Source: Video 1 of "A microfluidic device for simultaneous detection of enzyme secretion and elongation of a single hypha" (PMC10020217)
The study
The authors build a PDMS microfluidic device that traps single conidia of the filamentous fungus Trichoderma reesei and lets each hypha grow in its own narrow channel, supplied with medium by diffusion. They use it to film growth, morphology and cellulase production of individual hyphae.

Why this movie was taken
It is part of testing whether the device is useful for looking at processes inside a hypha. The strain is T. reesei QM9414 expressing histone H2B fused to AcGFP1, so green marks nuclei. Bright-field and GFP fluorescence are overlaid in a single panel; the long bright lines above and below are the channel walls. One frame every 30 s, with the clock printed from 0 to 31 min. Scale bar 25 µm. The channel width and the medium for this particular movie are not clearly stated.

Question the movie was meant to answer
How does the hypha change over time in the channel, and where are its nuclei and what do they do meanwhile?

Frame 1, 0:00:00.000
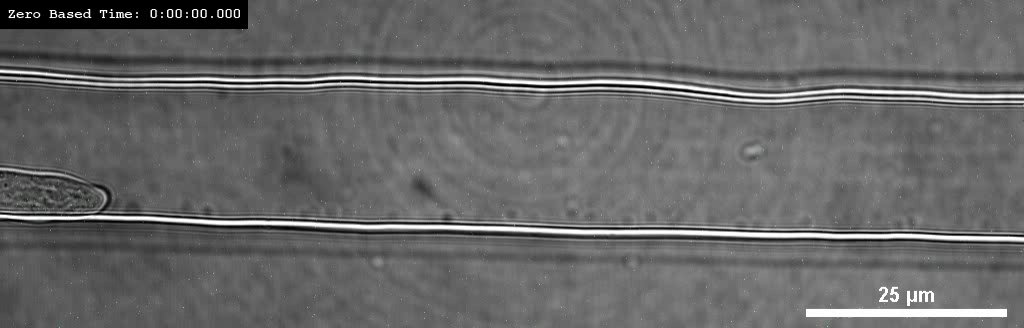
The system is a single hypha of Trichoderma reesei, a walled tube that lengthens only at its tip. In filamentous fungi generally, microtubule and actin motors carry secretory vesicles to the apex, where an apical vesicle cluster, the Spitzenkörper, feeds them into the membrane. The vesicles deliver membrane and wall-building enzymes, while turgor stretches the still-soft apical wall and the wall behind it stiffens. Many nuclei share the cytoplasm of the tip compartment, and they must follow the apex and divide to keep supplying the growing tube. H2B-AcGFP1 sits in chromatin, so it should report where nuclei are and whether they move or divide as the hypha extends.

At time zero only the leading 13 µm or so of the hypha has entered view. It is about 6 µm wide, has a smooth, rounded tapering apex and holds granular cytoplasm, probably organelles and vesicles, all consistent with an intact, polarized tip. It lies along one wall of a channel roughly 17 µm wide, with over 100 µm of open space ahead, so nothing confines it on the other side. I see no clear H2B-AcGFP1 signal in this stretch. Nuclei probably lie farther back, as many fungi keep them out of the extreme apex, though weak or out-of-focus signal is possible. One frame cannot show whether the tip is growing.

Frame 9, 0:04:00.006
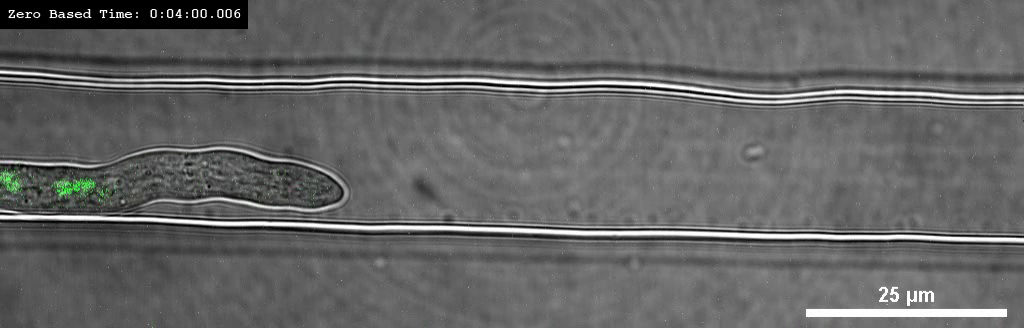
The hypha is growing fast and steadily by tip extension. Its apex advances about 30 µm in 4 min, close to 7.4 µm/min, with no clear pause. The bend formed when the apex veered off the wall, around 1–1.5 min, stays in place while new tube is added ahead, which supports a stiffened rear wall and expansion only at the apex. The apex then curves back toward the wall. The Spitzenkörper probably shifted off-axis, perhaps after contact with the wall, though spontaneous meandering is possible.

Nuclei follow, supporting the earlier guess that they lay farther back. A weak H2B-AcGFP1 signal enters at 2.5 min, followed by a brighter, elongated two-lobed body and then another behind it. The leading signal stays about 30 µm behind the apex, so nuclei advance past the stationary bend at roughly tip speed. Microtubule motors, cytoplasmic bulk flow or both could carry them. The two lobes may be neighbouring nuclei or one stretched nucleus; division is not shown.

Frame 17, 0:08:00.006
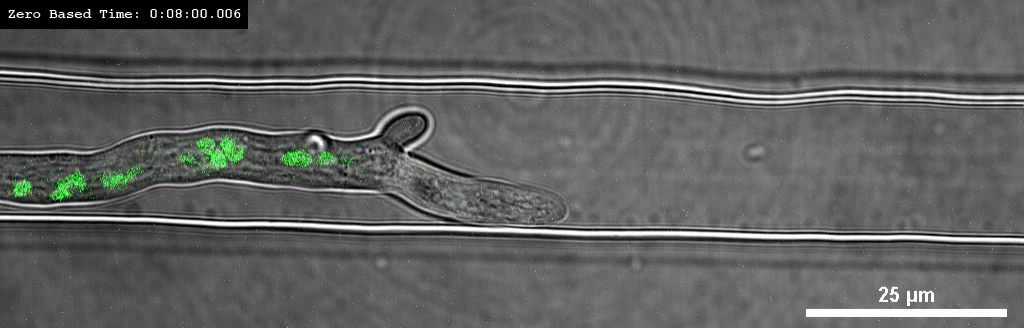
The hypha is reorienting its tip, and then it branches. Between 4:30 and 5:30 the apex turns sharply toward the channel wall and leaves a shoulder on the opposite flank, so the site of vesicle delivery probably shifted off-axis. The tip meets the wall at about 6 min and follows it, still averaging roughly 7 µm/min. The new segment looks slightly narrower, though it is at a different focus.

The shoulder changes little until 6:30, then a bud is clear by 7:30 and about 6 µm long at 8:00, some 17–20 µm behind the apex. Part of the secretory machinery was probably left there or re-formed, making a second polarized site without visibly slowing the main tip. A small bump farther back may be another bud.

Nuclei keep pace: the leading bright one stays about 33 µm behind the apex. Separate nuclei and a cluster of at least three follow, and none has entered the branch. Their regrouping does not show division.

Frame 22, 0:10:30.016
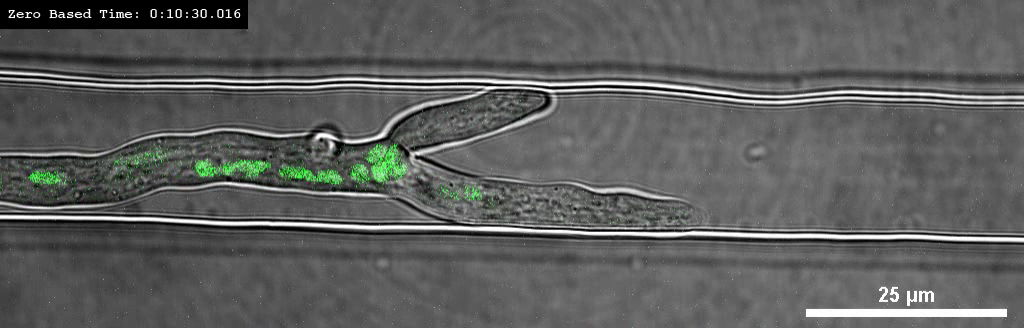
The hypha now feeds two fast-growing tips from one trunk. The branch lengthens from about 6 to 21 µm, roughly 6 µm/min, so its apex probably has its own working vesicle supply. It reaches the opposite channel wall by about 10 min and turns along it without stopping. The main apex gains about 17.5 µm and still averages 7 µm/min, so the new tip costs it no visible growth and supply from the trunk is probably not limiting. The main apex also leaves a faint new shoulder on its free flank.

Nuclei pass the fork into the main hypha, though dimly, perhaps from lying out of focus; the leading signal stays nearly 30 µm behind the apex. The cluster travels about 8 µm/min, slightly faster than either tip, and four nuclei sit at the fork by 10:30. Its grouped movement favours bulk flow, though motors could contribute. None has entered the branch. Elongated bodies resolve into lobes, but division is not shown.

The rear bump has not extended visibly in this plane, leaving its identity unclear.

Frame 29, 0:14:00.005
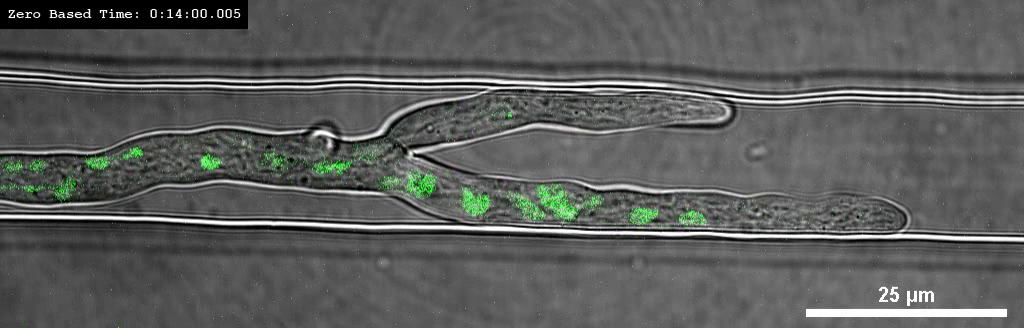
The hypha has now supplied its branch with a nucleus. The cluster at the fork splits: at 11:00 it straddles the two openings, and by 11:30 one nucleus lies inside the branch base while the others enter the main hypha. Cytoplasmic streams feeding the two tips could part the cluster this way, but motors may also pull nuclei along different microtubule tracks. The split is unequal, with one visible nucleus in the branch and about six or more signals in the main limb. A nucleus's position on reaching the fork may decide its route.

The branch nucleus advances about 4.5 µm/min and falls slightly behind its apex, to about 28 µm; its dimming probably reflects loss of focus. The branch grew over 20 µm without a visible nucleus, so existing trunk cytoplasm probably sustained it.

Both tips remain fast, the main one about 7.3 µm/min and the branch about 6.5, so neither visibly starves the other. Nuclei elongate at the fork, then look rounder, but division is not shown.

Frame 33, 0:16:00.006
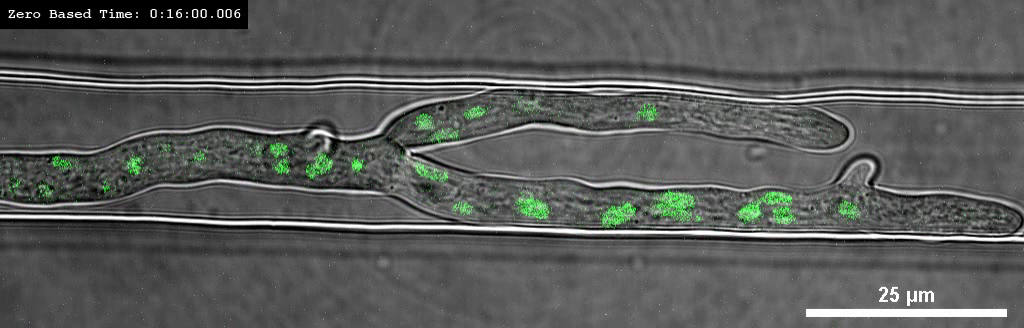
The hypha starts a second side branch while stocking the first with nuclei. A gentle shoulder left behind the main apex sharpens into a point by 15:30 and a narrow bud about 4 µm long by 16:00. It emerges 18–20 µm behind the apex on the free flank, much like the first branch, so the same re-formation of a secretory site probably recurs. The main tip keeps about 7 µm/min and the older branch rises to about 7.3, so neither visibly pays for the new site.

More nuclei now enter the older branch, leaving about five signals there and weakening the idea of a strongly biased fork. Its leader brightens again, supporting loss of focus as the earlier cause of dimming. Leading nuclei move about 9–10 µm/min, outpacing both apices and closing to about 25 µm in the branch and 22 µm in the main limb. Motors or faster mid-tube flow could explain this. The main leader reaches the bud's base but has not entered it. Division is still not shown.

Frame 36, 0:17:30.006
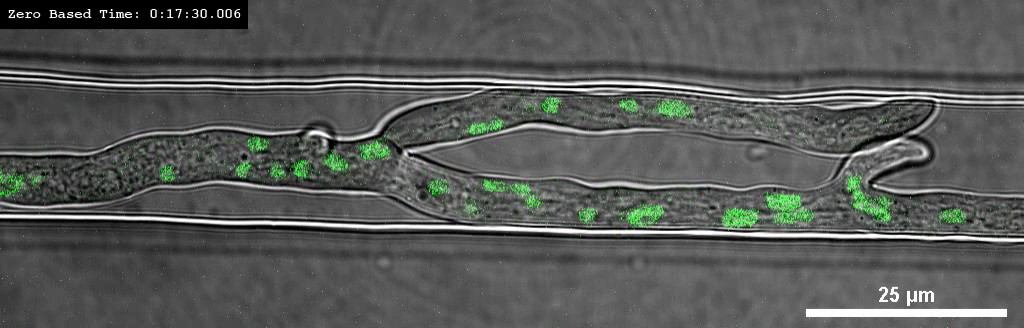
The hypha turns its second bud into a growing branch, and a nucleus already reaches into its mouth. The bud extends about 8–9 µm at 5–6 µm/min, and its tip swings forward as it meets the older branch's flank. That branch, previously heading away from the channel wall, bends back toward it without slowing (about 7 µm/min). Contact probably deflected both secretory sites, although meandering or mutual avoidance is possible; nothing shows fusion.

The leading main nucleus passes the new fork, but by 17:00 one from the following group stretches into its opening, and by 17:30 its front lies inside the branch base while its body stays in the main limb. Entry is thus only partial. The first branch had grown over 20 µm before receiving a nucleus, so the timing probably depends on when a cluster arrives rather than on branch length.

In the older branch, some nuclei advance over 10 µm/min while one beside the side wall creeps at about 3. Uniform flow cannot explain this; faster mid-tube flow, motors or tethering could. Its leading signal fades almost completely, probably through defocus; division is not shown. The main apex left view by 16:30.

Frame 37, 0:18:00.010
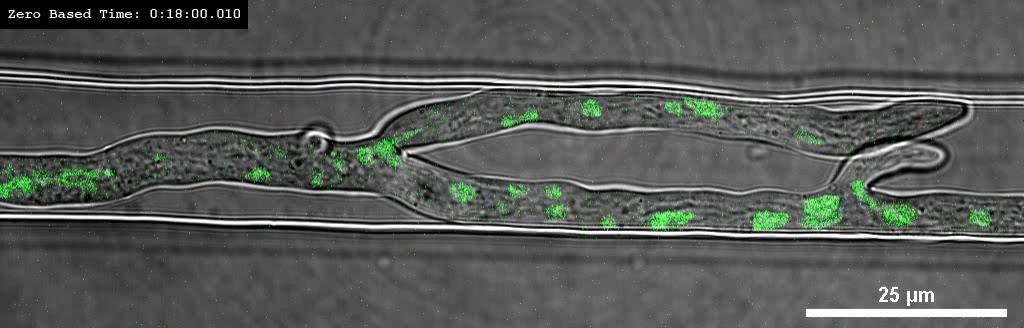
The hypha keeps feeding its branches, but the newest branch's first nucleus is held at the entrance. Its chromatin remains draped around the fork while the branch tip extends about 2 µm (about 4 µm/min), so entry is still only partial. It may be caught between streams into the two limbs, or pulled along both by motors, while a neighbour in the main limb moves on past the fork.

The older branch's tip now advances about 8 µm/min, slightly faster than before, so crossing the new branch has not stalled it. Its leading nucleus reappears about 20 µm behind the apex, so it had probably only left focus. The formerly slow nucleus beside the side wall now travels about 9 µm/min, like its neighbours, which favours temporary tethering or slower flow near the wall.

At the first fork, chromatin draws into a thin strand toward the older branch, and a fresh group of nuclei arrives from the rear. Nuclear transport thus continues; division is still not shown.

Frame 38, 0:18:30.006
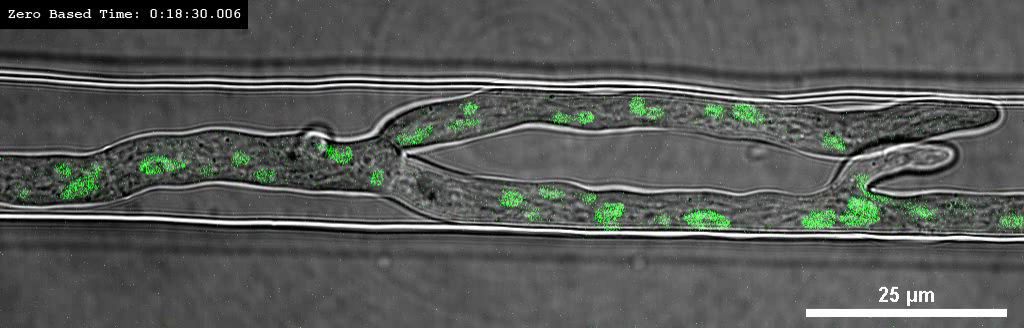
The hyphal trunk keeps delivering nuclei to both limbs while probably starting a septum behind them. About 35 µm behind the first fork, small dark stubs appear on opposite side walls, with a fresh group of nuclei still just to their rear. In other filamentous fungi a cross wall grows inward from the side wall behind a contractile actomyosin ring [PMC4011870]; one frame makes this only a likely reading.

The nucleus held at the newest fork is stretched further. Its chromatin still hooks around the crotch, but the part in the main limb is drawn into a thin tail, so the signal spans about 10 µm rather than 8. This supports opposing flow or motor pull, with the crotch as a snag. A bright pair arrives just beneath the fork without entering the branch.

The newest branch gains only 1–1.5 µm (about 2.5 µm/min), perhaps from crossing its neighbour or limited supply. The older branch's tip reaches about 8 µm/min.

Limb nuclei mostly travel 8–12 µm/min; trunk nuclei appear to move about 15, if matched correctly. One trunk's flow feeding several tips would explain that difference, though motors could contribute. Division is still not shown.

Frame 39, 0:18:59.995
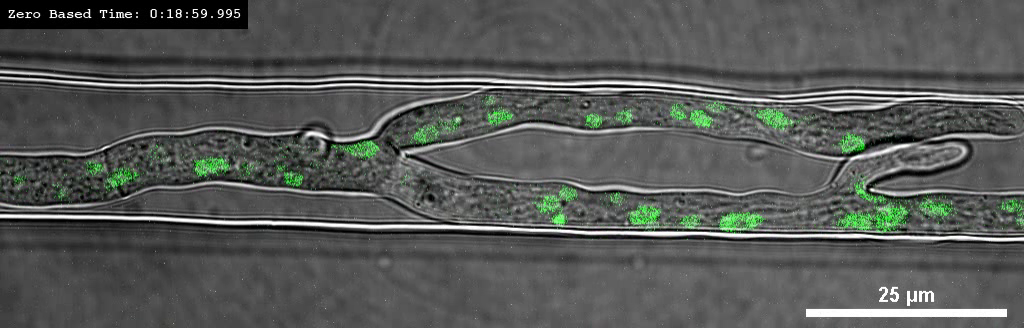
The hypha is building a septum across its trunk while nuclei still pass through the gap. The wall stubs seen earlier now reach inward from both sides, and one large nucleus spans the plane between them, about 5 µm ahead of its likely position 30 s before. It keeps its full width, so the opening must still be wide.

At the newest fork, the bright pair beneath the opening advances about 4 µm and stays in the main limb, so arriving there does not ensure entry. The held nucleus still hooks around the crotch, but its chromatin now spans only about 6–7 µm and its thin tail has gone. It may have recoiled elastically, or the tail may partly have belonged to the neighbour that moved on, so my earlier claim of progressive stretching is less secure.

The newest branch extends at about 3.5 µm/min, while the older branch's apex reaches the edge of view. That branch's leading nucleus slows to about 5 µm/min against the side wall, near where the branches cross, while those behind travel 7–12, again suggesting wall-side drag or tethering. Trunk nuclei move about 10–13 µm/min. Division is not shown.

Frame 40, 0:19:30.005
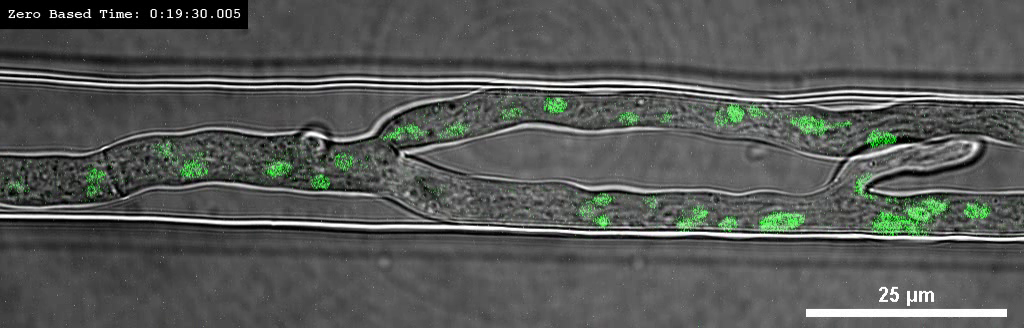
The hypha's trunk septum closes further while nuclei stream past its newest branch. The dark line now runs across most of the trunk, with two nuclei just behind it and the one that spanned its plane probably about 5 µm ahead, so that nucleus got through. Stubs that lengthen from both side walls make inward growth of a cross wall the likeliest reading.

The newest branch's own nucleus stays hooked around the crotch. That chromatin barely moves while neighbours in the main limb pass at about 8–11 µm/min, so it is probably snagged or tethered rather than simply missed by flow. The branch tip still extends about 1.5–2 µm (3–4 µm/min), so growth here again precedes full nuclear entry.

In the older branch, the leading nucleus clears the crossing and speeds up to 7 µm/min, so its delay was temporary. The nucleus behind it now shows a thin chromatin extension about 3 µm long, pointing toward the tip. This fits motor pulling at its front, though faster flow ahead could also draw it out.

At the first fork, one nucleus elongates into the older branch's base. Trunk nuclei appear to move about 15 µm/min, if matched correctly. Division is not shown.

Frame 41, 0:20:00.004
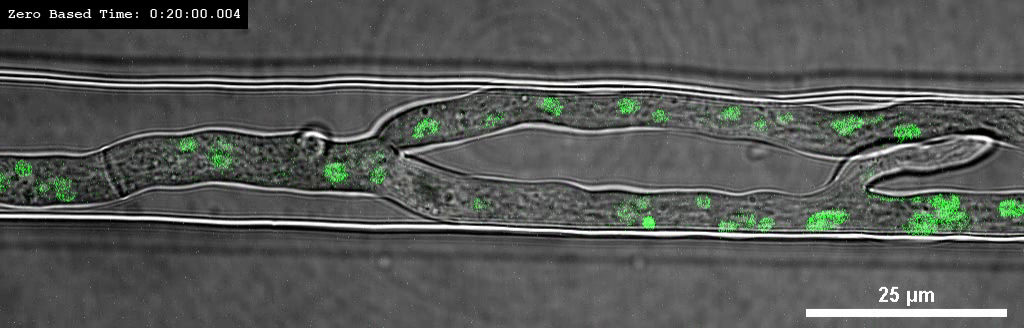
The hypha's trunk septum now forms a continuous line, while the trunk still carries nuclei forward. The ingrowths from the two side walls meet in a sharp, slightly curved partition about 35 µm behind the first fork, and it stays put amid moving nuclei. In other filamentous fungi such a wall keeps a central pore through which organelles, including nuclei, flow [PMC4011870]; no pore is resolved here. Nuclei nearer the fork still advance, roughly 6–14 µm/min depending on how they are matched, but those beside the septum cannot be matched well enough to show passage or blockage.

At the newest fork, the snagged nucleus is being drawn out of the branch: its signal there fades and a thin chromatin strand now runs into the main limb. Main-limb flow or motors are probably winning. The branch tip still extends, at only about 2.5 µm/min, and its front now touches its neighbour's edge.

In the older branch, the second nucleus keeps its forward extension while moving about 9 µm/min, favouring sustained pulling over a momentary distortion. Division is not shown.

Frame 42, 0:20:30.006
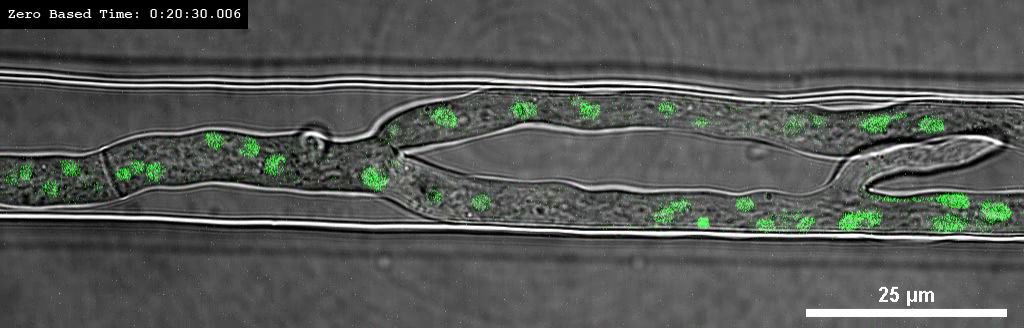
The trunk's new septum still lets nuclei through, so it is probably incomplete or has an open central pore. Three signals now lie 2–6 µm ahead of the partition, where none was visible at 20:00, while a group stood just behind it. Crossing is the simplest reading, although passage itself fell between frames and emergence from outside focus remains possible. Bulk flow could carry nuclei through the opening, with or without motors.

At the newest fork, the snagged nucleus is almost out of the branch. Its chromatin there has nearly gone, while a strand about 8 µm long trails along the main limb's inner wall to a bright body, probably the same nucleus. Pull toward the main limb has therefore largely won, leaving the branch without a clear nucleus. Its tip still extends, at about 2.5 µm/min.

In the older branch, the second nucleus keeps its forward extension at about 7 µm/min, consistent with sustained pulling. Division is not shown.

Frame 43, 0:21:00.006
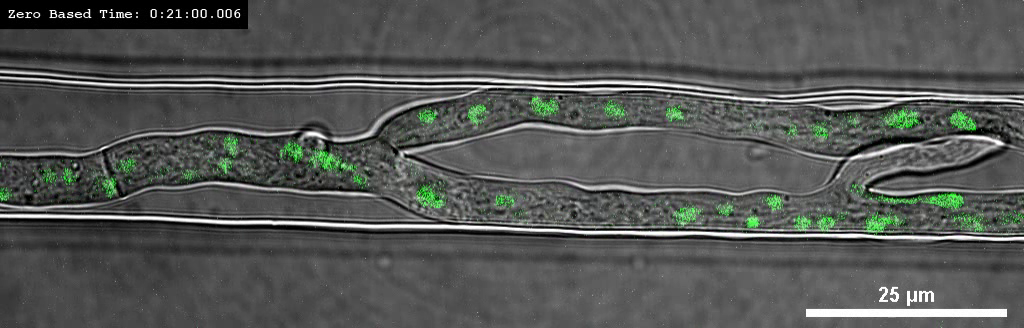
The snagged nucleus has stalled rather than slipping free. Its body stays about where it was in the main limb, or recoils slightly, while its strand still runs back to the crotch, where a small chromatin patch shows more clearly. My view that main-limb pull had largely won was premature: part of this nucleus is probably still caught or tethered as neighbours move past at roughly 5 µm/min. The newest branch still lacks a clear nucleus, and its tip shows little extension, though it may be leaving focus beneath its neighbour.

A signal now overlaps the septum line, supporting passage, although it lies near the side wall and could be at another depth. Trunk nuclei ahead probably move 16–20 µm/min, if matched correctly, so the septum has not stopped forward transport.

In the older branch, the second nucleus loses its forward extension yet still advances about 7 µm/min, so its transport does not require that stretched shape. Division is not shown.

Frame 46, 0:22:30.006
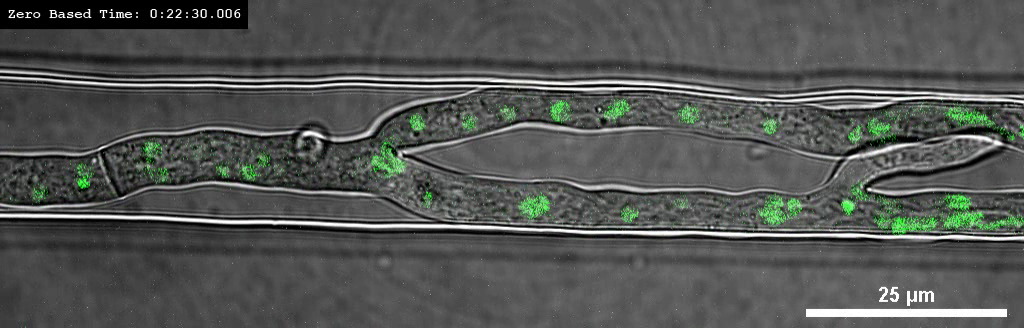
The hypha's young trunk septum still lets nuclei through, while transport in the main limb eases slightly. Chromatin overlaps the partition at 21:30; by 22:00 two nuclei lie just ahead and another sits against the rear face; by 22:30 more lie about 5 µm ahead while a bright nucleus waits 3–4 µm behind. Passage is the simplest reading. In Neurospora, septal ingrowth takes about 5.5 min to complete [PMC4011870], so this opening may still be narrowing, but that cannot be seen here. Large main-limb nuclei fall from about 8–11 to 6–7.5 µm/min, and those in the older branch mostly hold 6–7.

The snagged nucleus recoils about 1 µm more toward the crotch by 21:30, then loses its strand by 22:30. Its body rounds up and only then creeps forward, which supports an elastic tether that let go. Chromatin remaining at the crotch may be a torn fragment or a second nucleus. The newest branch still lacks a clear nucleus; its outline now runs into its neighbour's edge, so growth of its apex cannot be judged.

In the older branch, nuclei develop forward extensions near the crossing, suggesting locally faster flow or motor pulling there. At the first fork, a cluster presses against the crotch. Division is not shown.

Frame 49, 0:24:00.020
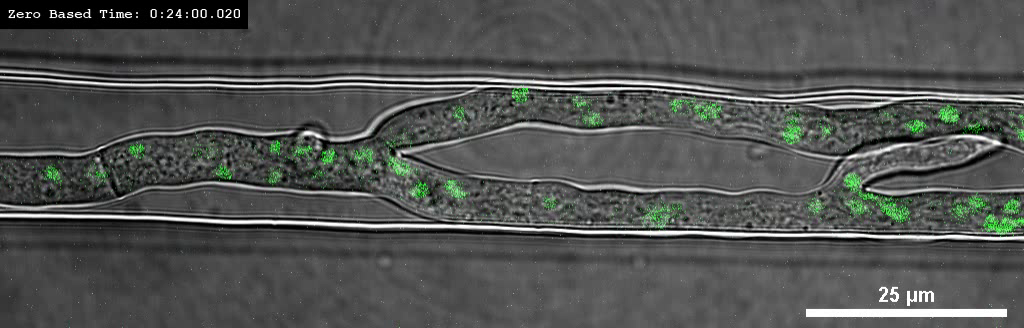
The hypha still passes nuclei through its trunk septum and probably begins a second one. A pair just behind the trunk partition at 23:30 is replaced at 24:00 by one nucleus about 4 µm ahead and faint chromatin at the line itself. Passage is likely, although the exact match is uncertain. A very faint line also crosses the main limb at 24:00, about 17 µm past the first fork; it could be an early septum, but one frame cannot establish that. Main-limb nuclei recover to about 9–10 µm/min, whereas several in the older branch slow from roughly 10 to 5. Flow may be shifting between limbs, or motor pulling may vary locally.

At the newest fork, chromatin again drapes around the crotch by 23:30. By 24:00 its deeper part has left the branch and a main-limb body trails toward the crotch, while a compact nucleus occupies the branch mouth. That nucleus probably just arrived, but retracted chromatin could also have rounded up. Repeated snagging suggests that the fork itself hinders entry. The branch beyond lacks a clear nucleus, and its apex stays hidden against its neighbour.

At the first fork, the pressed cluster partly separates into the main limb. Division is not shown.

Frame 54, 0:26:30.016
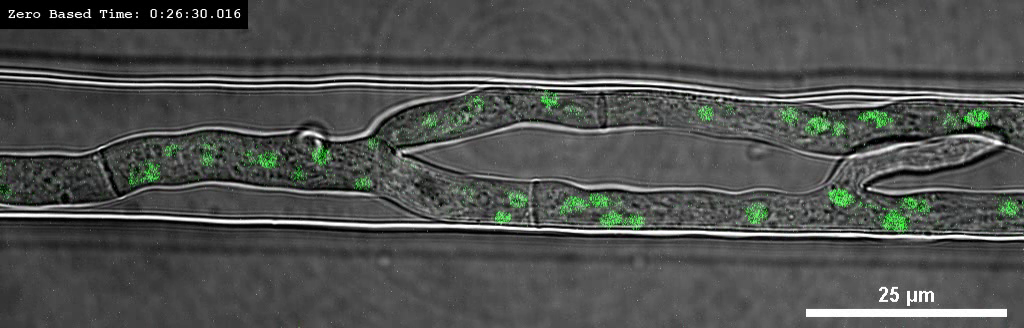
The hypha is partitioning itself behind its growing tips while keeping its cytoplasm connected. The faint line in the main limb, about 17 µm past the first fork, sharpens into a second septum by 25:00. A third shows as a small stub on the older branch's wall at 26:00 and crosses it by 26:30, about 25 µm past that fork. With the trunk septum, these begin to mark off a forked compartment. In Aspergillus nidulans septation follows nuclear position and cell cycle, but in Neurospora, whose nuclei divide asynchronously, the link is hard to establish [PMC4011870]; no division is shown here.

The main-limb septum is passable while young. Chromatin overlaps its plane at 24:30; a cluster just behind it at 25:30 straddles it at 26:00, and about four nuclei lie ahead by 26:30. Nuclei also appear to cross the trunk septum between 26:00 and 26:30. Downstream transport holds at about 6–9 µm/min.

At the newest fork, the compact nucleus stretches around the crotch at 24:30 and is drawn into the main limb by 25:00. Another follows a similar route before a new one arrives, so main-limb pull probably keeps diverting them. The branch beyond shows no clear nucleus, and its apex stays hidden.

